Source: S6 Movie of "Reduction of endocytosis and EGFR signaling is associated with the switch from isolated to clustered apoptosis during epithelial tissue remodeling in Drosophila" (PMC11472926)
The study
During Drosophila metamorphosis the larval epidermal cells (LECs) of the abdomen are replaced by adult precursor cells, the histoblasts. The authors film living pupae and test what endocytosis and EGFR/ERK signalling do in LEC removal.

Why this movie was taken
It belongs to the tests of EGFR ligands and compares LEC elimination between genotypes. Panels: control (top left), RNAi against the EGFR ligand vein, vn (top right), RNAi against the receptor EGFR (bottom left); the bottom right quarter carries the label and clock. RNAi and marker are driven by pnr-GAL4, active in most LECs except near the segment boundary. Green is nls::ECFP::Venus, a fluorescent protein in the nuclei of these cells. Dorsal abdomen, confocal; one representative pupa per genotype. The clock runs from 20:00 to 35:00 hours after puparium formation (hAPF); 91 frames, so about 10 min apart if evenly spaced. The printed scale bars read 100 µm (the caption says 25 µm).

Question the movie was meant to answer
How do the number and arrangement of labelled LEC nuclei change over time in each genotype, and do the three differ?

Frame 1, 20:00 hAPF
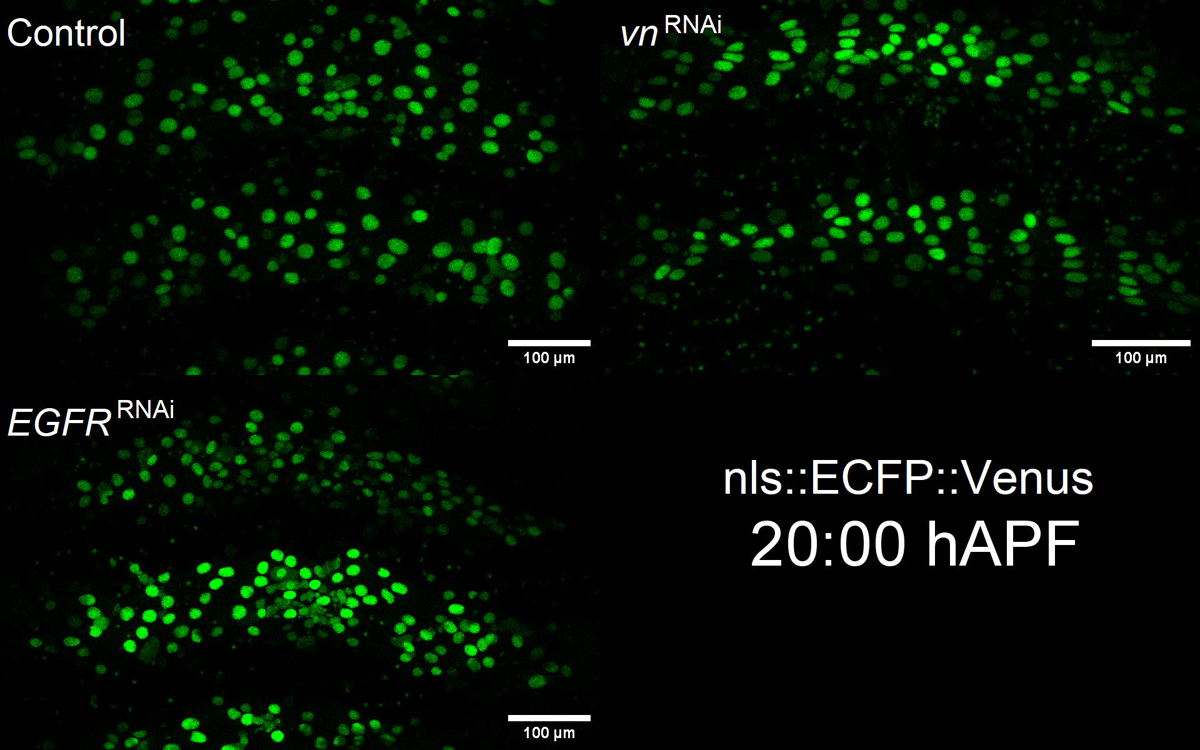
The pupal abdomen is exchanging one epidermis for another. Larval epidermal cells (LECs) are large, polyploid and non-dividing. From other work, histoblasts multiply in lateral nests and spread toward the dorsal midline from about 20 h, while LECs activate caspases, extrude basally and are engulfed by haemocytes; LEC nuclei fall slowly between 20 and 26 h and are nearly gone by 35 h (PMC13615693). Their loss must match histoblast advance so that the epithelium stays sealed. EGFR/ERK signalling protects other Drosophila epithelia from losing cells (PMC10108703), so the movie tests whether depleting the secreted ligand Vein, or the receptor itself, changes when and where LECs leave.

At 20:00 hAPF, all three pupae still hold many LECs, whose nuclei, about 16 µm across in the control, form a transverse band in each segment. The dark strips between bands at least partly reflect weak pnr-GAL4 activity near segment boundaries, so they need not lack cells. No histoblasts are recognisable yet.

The genotypes already differ. Control nuclei lie about 24 µm from their nearest neighbour, EGFR RNAi nuclei about 19 µm and vn RNAi nuclei about 15 µm, and the vn bands are about half as broad. Nuclear areas are roughly a fifth smaller in both knockdowns. The EGFR RNAi midline also holds bodies much smaller than nuclei, including hazy ones, so some LECs there are probably already dying. Earlier loss, altered cell shape, stage or individual variation could explain these differences. Small specks between the vn RNAi bands may be fragments or other labelled cells. One frame cannot show elimination rates.

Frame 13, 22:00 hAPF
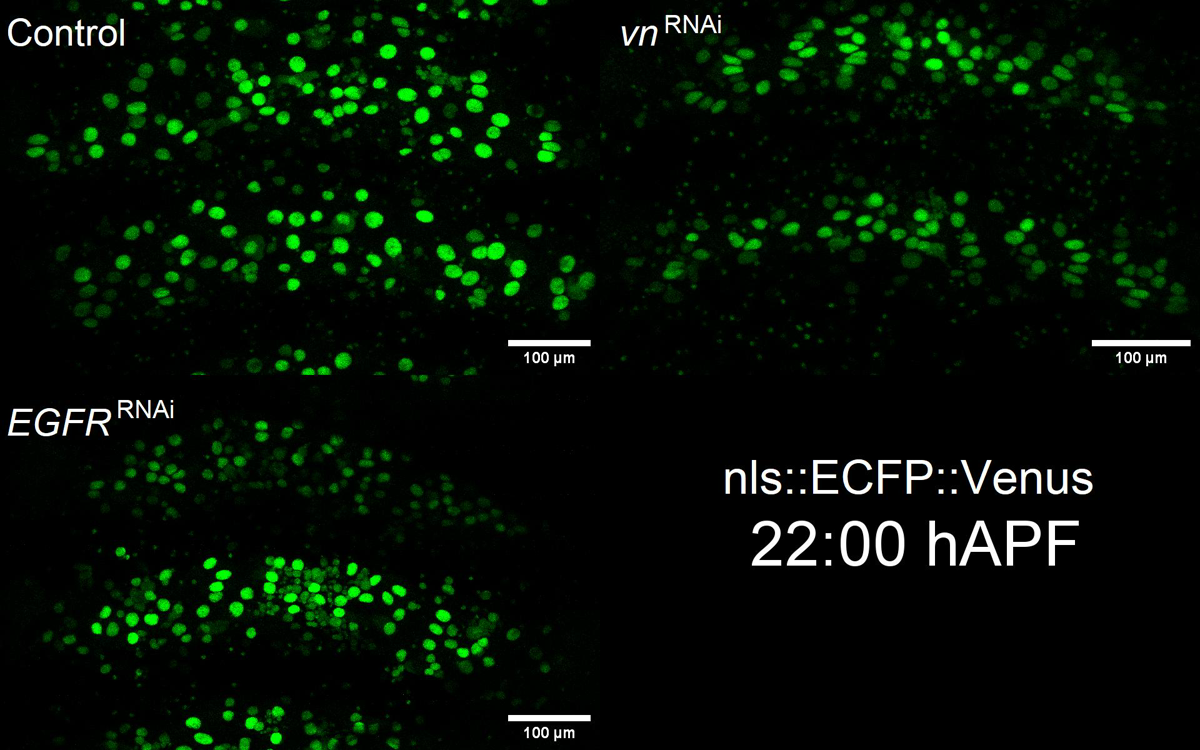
LECs are already dying in all three pupae, mostly scattered through bands that otherwise hold together. In the control, most nuclei keep their neighbours and brighten, so reporter is probably still accumulating. One LEC in the anterior band shows a whole sequence: marker leaks around its nucleus from about 20:30, fills the cell, leaves no sharp nucleus by 21:30, and becomes a cluster of granules by 21:50-22:00. Others in the next band begin leaking at 21:40-22:00. An nls reporter should stay nuclear, so this leakage probably marks nuclear breakdown in dying cells, although haemocytes carrying engulfed marker could look similar.

EGFR RNAi LECs lose more: bright nuclei fall by roughly a sixth, with dimming of the anterior band contributing. A lateral LEC in the middle band is hazy at 20:20, a rosette of bodies by 20:40 and a compact clump by 21:00. The midline cluster keeps its small round bodies among intact nuclei while nearby cells turn hazy, which suggests debris from continuing deaths.

vn RNAi LECs join from about 21:20. Neighbouring cells at one lateral end of the posterior band and near its midline blur, leak marker and clump by 22:00. The bands dim, and their outer nuclei drift medially at only about 3-6 µm per hour.

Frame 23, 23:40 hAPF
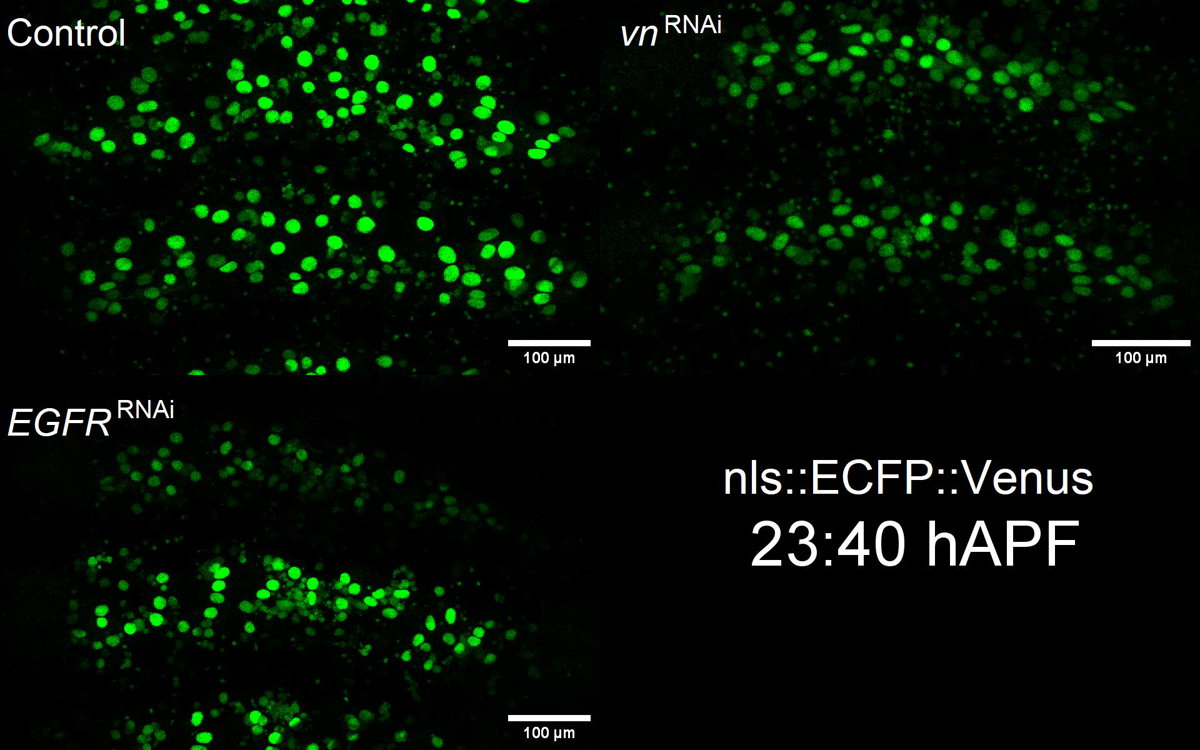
Individual control LECs show what their removal looks like. In the central band, two cells hazy at 22:00 fill irregular, cell-sized patches around 22:20-22:30, become clusters of small bodies by 22:50, then largely disperse. Another cell in the band anterior to it follows the same course later, hazy at 22:50-23:20 and fragmented by 23:40. Leakage followed by fragmentation within about an hour fits apoptosis, probably with haemocytes clearing the pieces, though neither caspase nor haemocytes are labelled. Neighbouring nuclei stay intact and hardly move, so death remains scattered and the control bands keep their width.

EGFR RNAi LECs thin more obviously: bright nuclei drop by about another sixth and gaps open in the middle band. Fresh haze and small bodies spread at the midline of the posterior band, where a small cluster was already present, and the middle cluster turns hazier as intact nuclei leave it, so dying LECs probably feed both.

vn RNAi bands begin to draw in from both sides, their outer nuclei moving medially at about 10-13 µm per hour. Nuclei become slightly rounder and less stretched across the segment, suggesting relaxed or rearranged cells. By 23:40 a fine, faint carpet of nuclei only about 5 µm apart borders the lateral ends of these bands. Its size and packing fit histoblasts, so their advance probably accompanies this narrowing. Hazy clumps persist at the midline and one lateral end.

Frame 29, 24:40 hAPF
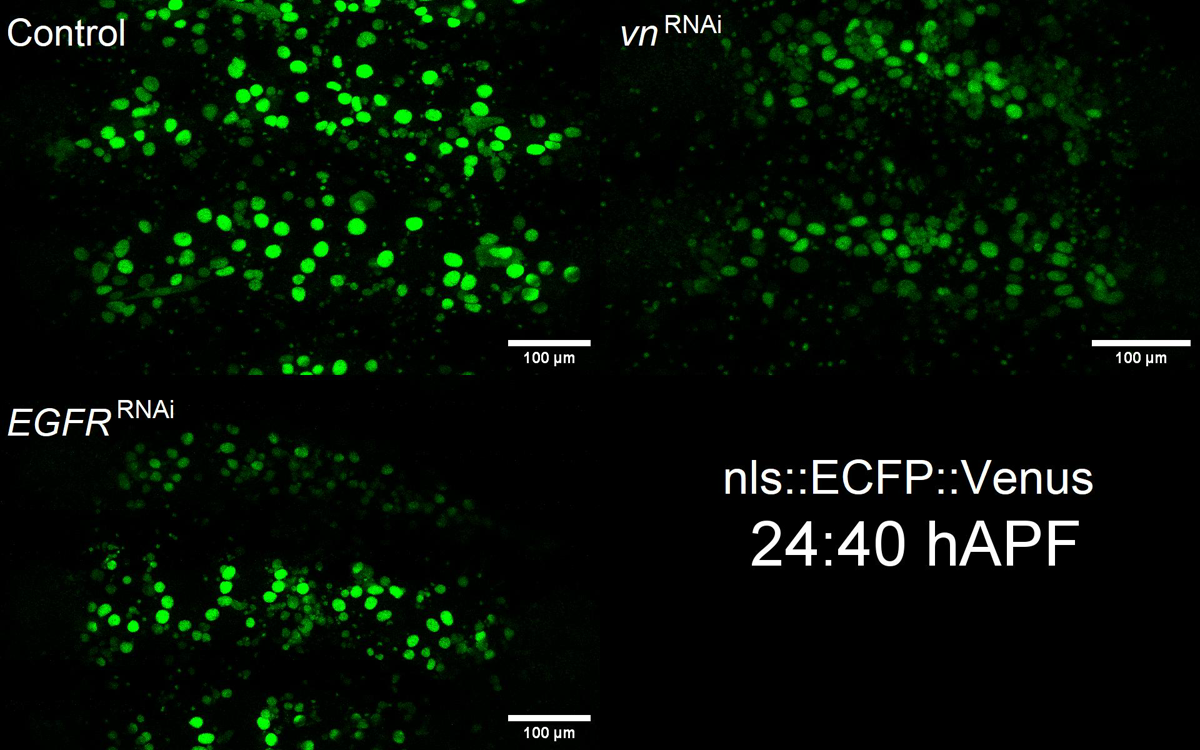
Control LECs keep dying singly, while vn RNAi LECs are swept medially. Several control LECs begin leaking marker within the hour: one near the midline of the central band turns hazy from about 24:10 and has lost its sharp nucleus by 24:40, while lateral cells fill irregular patches. A long, thin streak forms from about 23:50 around a lateral nucleus, which then loses its bright signal; this is probably a stretched LEC leaking marker. Older fragment clusters disperse, consistent with clearance, most neighbouring nuclei stay intact, and the outer LECs now start a slow medial drift of about 3-6 µm per hour.

In vn RNAi, outer LECs move inward at about 20-28 µm per hour and the faint histoblast carpets behind them close from about 530 to 470 µm apart. The anterior band loses its order: diffuse or granular clusters spread among its nuclei and at one lateral end. Narrowing here is therefore largely movement ahead of the histoblasts, with death added.

EGFR RNAi LECs keep thinning into small groups with little inward movement. The midline bodies in the posterior band largely disperse and those in the middle band dwindle, favouring dying-cell debris over a stable second cell type.

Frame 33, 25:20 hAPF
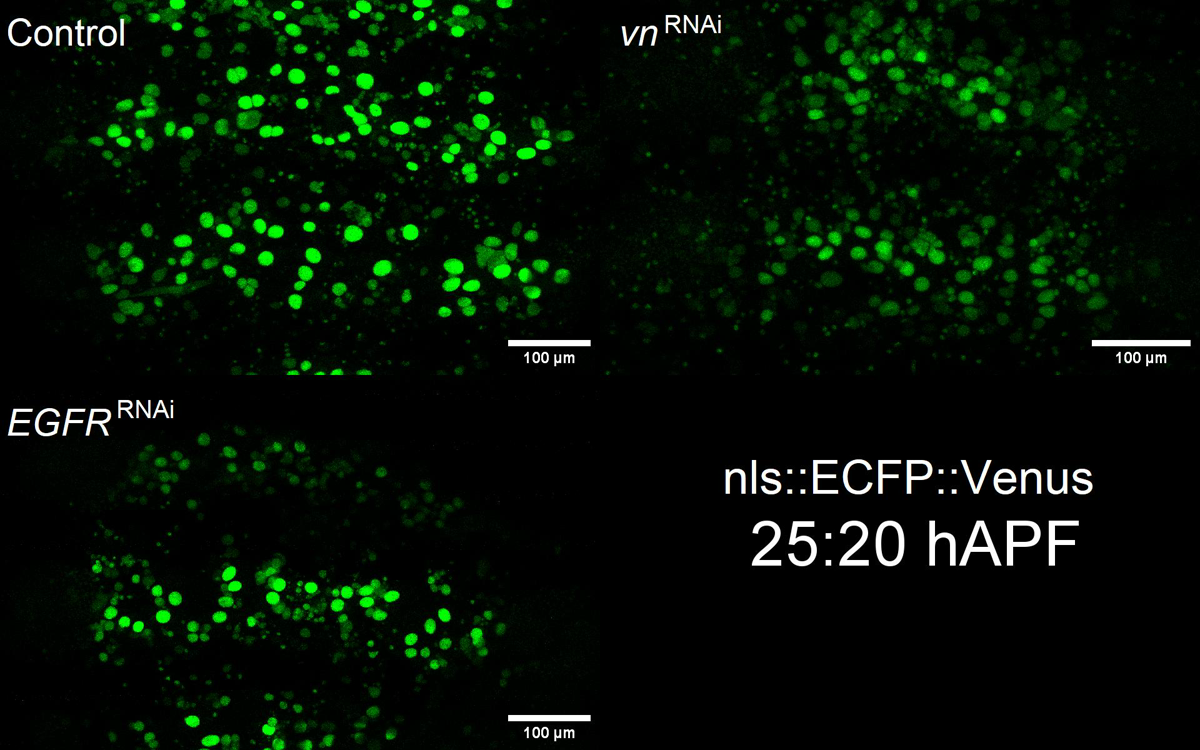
Control LECs keep dying singly, and the steps overlap between cells. The midline LEC in the central band that leaked marker from about 24:10 becomes irregular by 24:50, breaks into small bodies around 25:00 and is a fading cluster at 25:20, so leakage to dispersal takes over an hour. In the next band anteriorly, another LEC fills with diffuse marker at 24:50 and then condenses into a compact body, probably as it shrinks, while adjacent nuclei stay intact. A lateral patch there fragments as well. The long streak keeps its shape, so if it is a dying LEC it is a slow one.

In vn RNAi, outer LECs move medially at about 25-30 µm per hour, and the posterior band's nuclei scatter along the anterior-posterior axis as it shortens. The histoblast carpets on either side follow, closing to about 410 µm apart. The granular midline cluster loosens, and a hazy patch appears at a lateral end of the anterior band, consistent with continuing death plus rearrangement.

EGFR RNAi LECs remain in small groups separated by gaps, and the midline debris dwindles again. Bright nuclei barely change in number, so this interval shows no sudden wave of loss. A faint histoblast carpet now borders the middle band on both sides, and LECs on one flank begin moving inward.

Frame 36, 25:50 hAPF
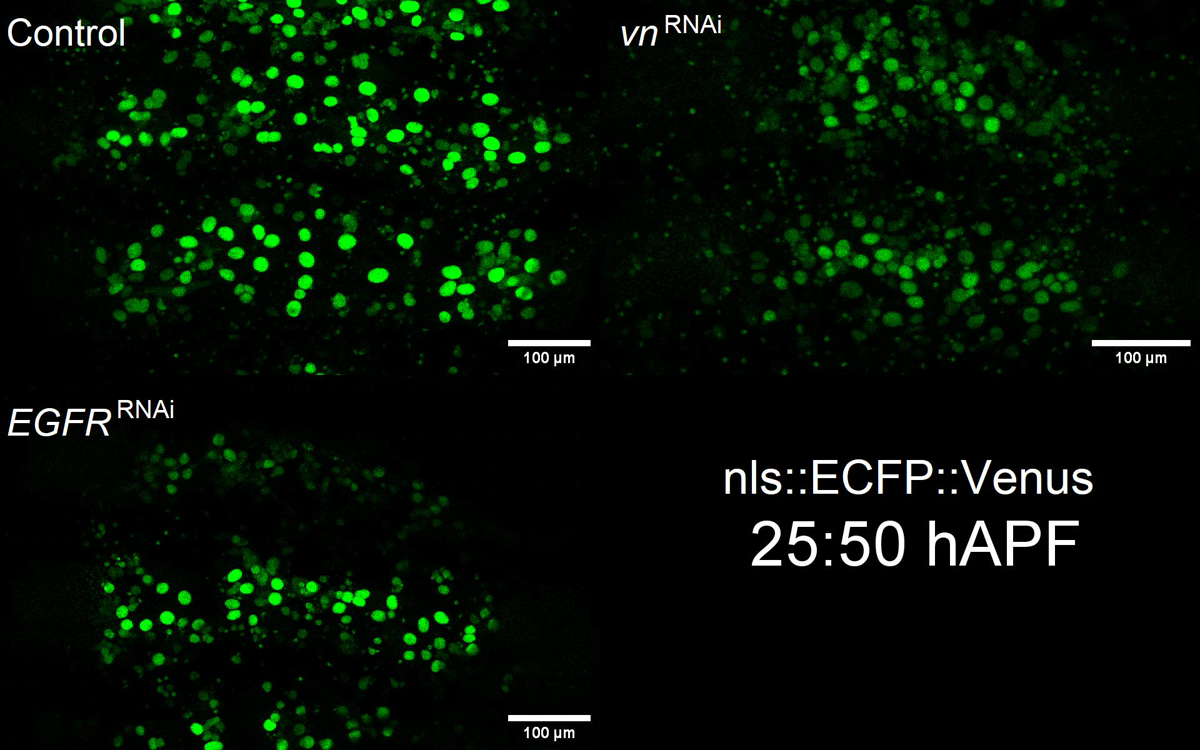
Control LECs continue through the death sequence one at a time. The compact LEC in the band anterior to the central one loses its outline by 25:30, then loosens into a faint granular cluster by 25:50. This supports reading its compaction as a dying stage before fragmentation. In the lateral central band, a hazy, cell-sized patch breaks into small rounded bodies by 25:40, while the older midline fragments keep shrinking, probably through clearance. Intact nuclei nearby keep their neighbours, so death remains local. The long streak dims by 25:50 but stays faintly visible among the lateral nuclei, without fragmenting.

In vn RNAi, the hazy patch at the lateral end of the anterior band becomes granular and dimmer, consistent with another cell breaking down. Both bands keep drawing in from both sides at about 20-25 µm per hour, with the histoblast fronts now about 370 µm apart, so LECs crowd medially and spread along the anterior-posterior axis.

EGFR RNAi LECs mostly keep their sparse groups, with small bodies among them fading and no abrupt loss, but their outer members now move medially at about 10-15 µm per hour ahead of the histoblasts.

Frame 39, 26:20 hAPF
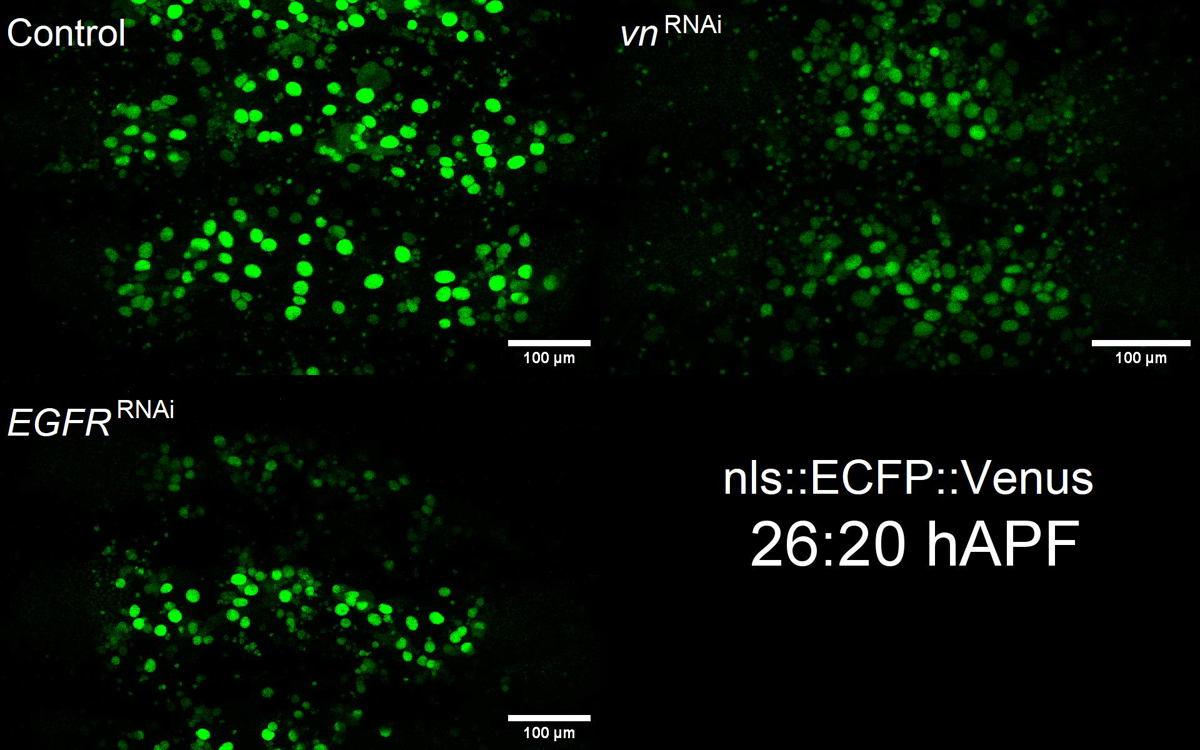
LEC death in the control now strikes a tight group of neighbours at once. In the anterior of the two fully visible bands, six separate nuclei near the midline had drawn into two short rows of three by about 26:00, lying pressed against one another. From 26:10 one continuous haze, about 100 µm across by 26:20, spreads around both rows, and all six nuclei become smaller and lobed together. The patch is much larger than the 25-50 µm spacing of LECs, so either several adjacent cells are dying in synchrony or these nuclei share one cytoplasm; cell borders are unlabelled. Two more cells nearby appear as smooth, hazy patches without a sharp nucleus, and more laterally a granular cluster emerges, probably a cell already fragmenting. The posterior band, including its midline row of nuclei, barely changes, so this burst is local; chance, mechanical crowding or a shared signal could explain it.

In vn RNAi, the haze at the lateral end of the anterior band gives way to small bodies, and granules persist among the nuclei, consistent with fragmentation and incomplete clearance. Both lateral ends still move inward at about 20-25 µm per hour. EGFR RNAi LECs also draw in from both ends, at about 17 µm per hour, but so far show no comparable burst.

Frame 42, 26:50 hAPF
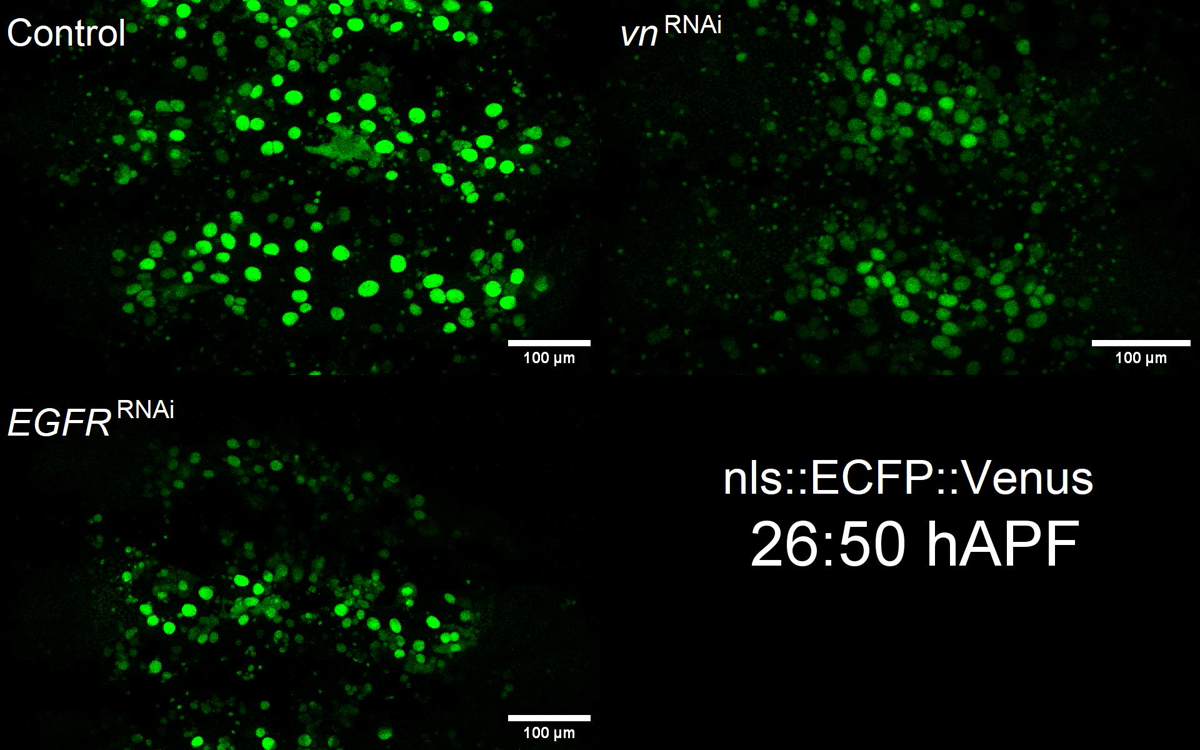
EGFR-depleted LECs now undergo a local burst of death. In the middle band, two groups on either side of the midline turn hazy and break into small bodies, one at about 26:30 and the other by 26:40. By 26:50 both places hold haze and granules where several sharp nuclei had been, while nuclei farther out in the band mostly survive and move inward at about 16 µm per hour. Death is thus concentrated well ahead of the histoblast fronts, still about 460 µm apart. Clustered death is not peculiar to this genotype; with one pupa each, its cause and relative frequency remain open.

In the control, the shared hazy patch loses its lobed nuclear bodies and becomes angular with pointed extensions by 26:50. This supports nuclear breakdown before fragmentation; the points probably reflect contraction while still attached to neighbours. One nearby hazy cell fades. The old lateral streak in the posterior band starts to widen again, while the midline row there stays intact. Faint histoblast carpets now border both ends of the bands, and the outermost LECs move inward at about 11 µm per hour.

In vn RNAi, both bands narrow from both sides and granules persist, consistent with continued rearrangement and loss.

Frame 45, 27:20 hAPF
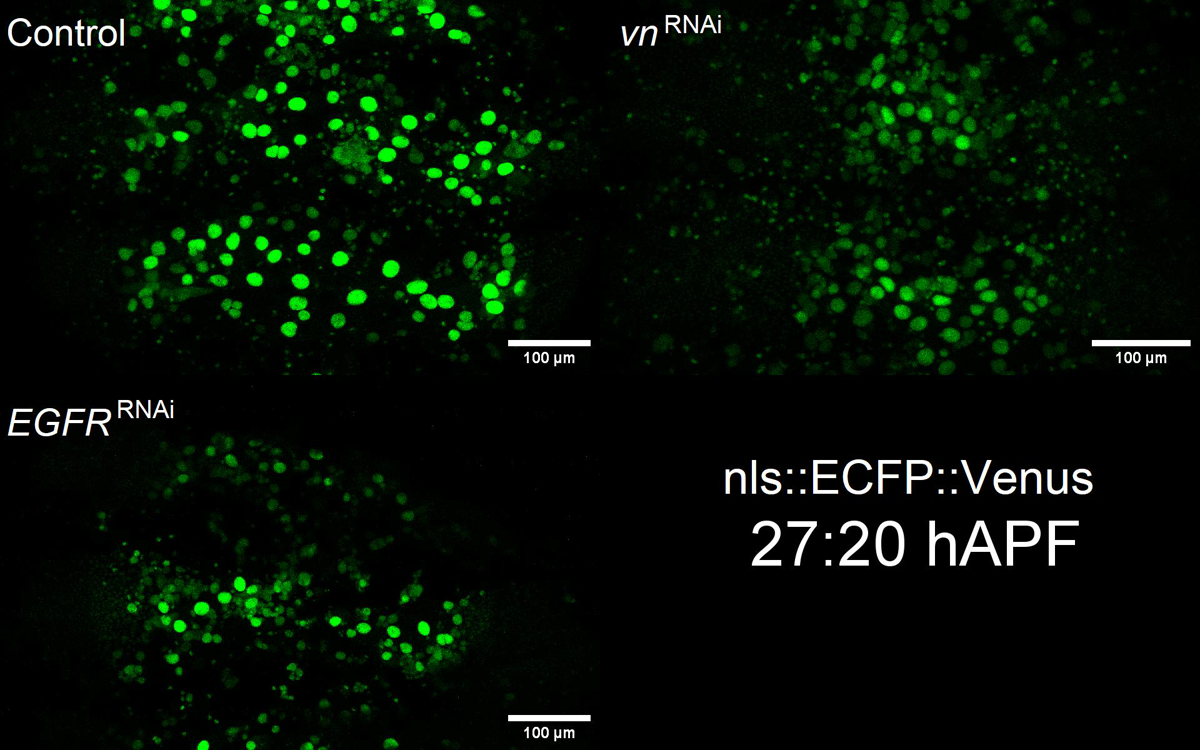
EGFR-depleted LECs are now losing the cells caught in the last burst, and their band is splitting. In the middle band, the hazy group on one side of the midline breaks up by 27:00 and has mostly dispersed by 27:20, leaving a gap with few bright nuclei. The group on the other side becomes a cluster of small bodies, with several intact nuclei still beside it. Farther out, another nucleus breaks into pieces by 27:00 and leaves a granular patch, so death is spreading beyond the first two sites, even as the outer LECs move inward at about 20 µm per hour with histoblasts behind them. Faint patches that change shape between the anterior and middle bands could be haemocytes carrying engulfed marker, but they are not labelled.

In the control, the angular patch loses its points by 27:00 and becomes a rounded, granular, dimming cluster, as expected if it detached and fragmented. The posterior band's midline row still holds, while its lateral streak has broadened into a hazy patch that still ends in a point.

vn RNAi LECs dim and both bands keep narrowing at about 20 µm per hour from each side, without a distinct burst.

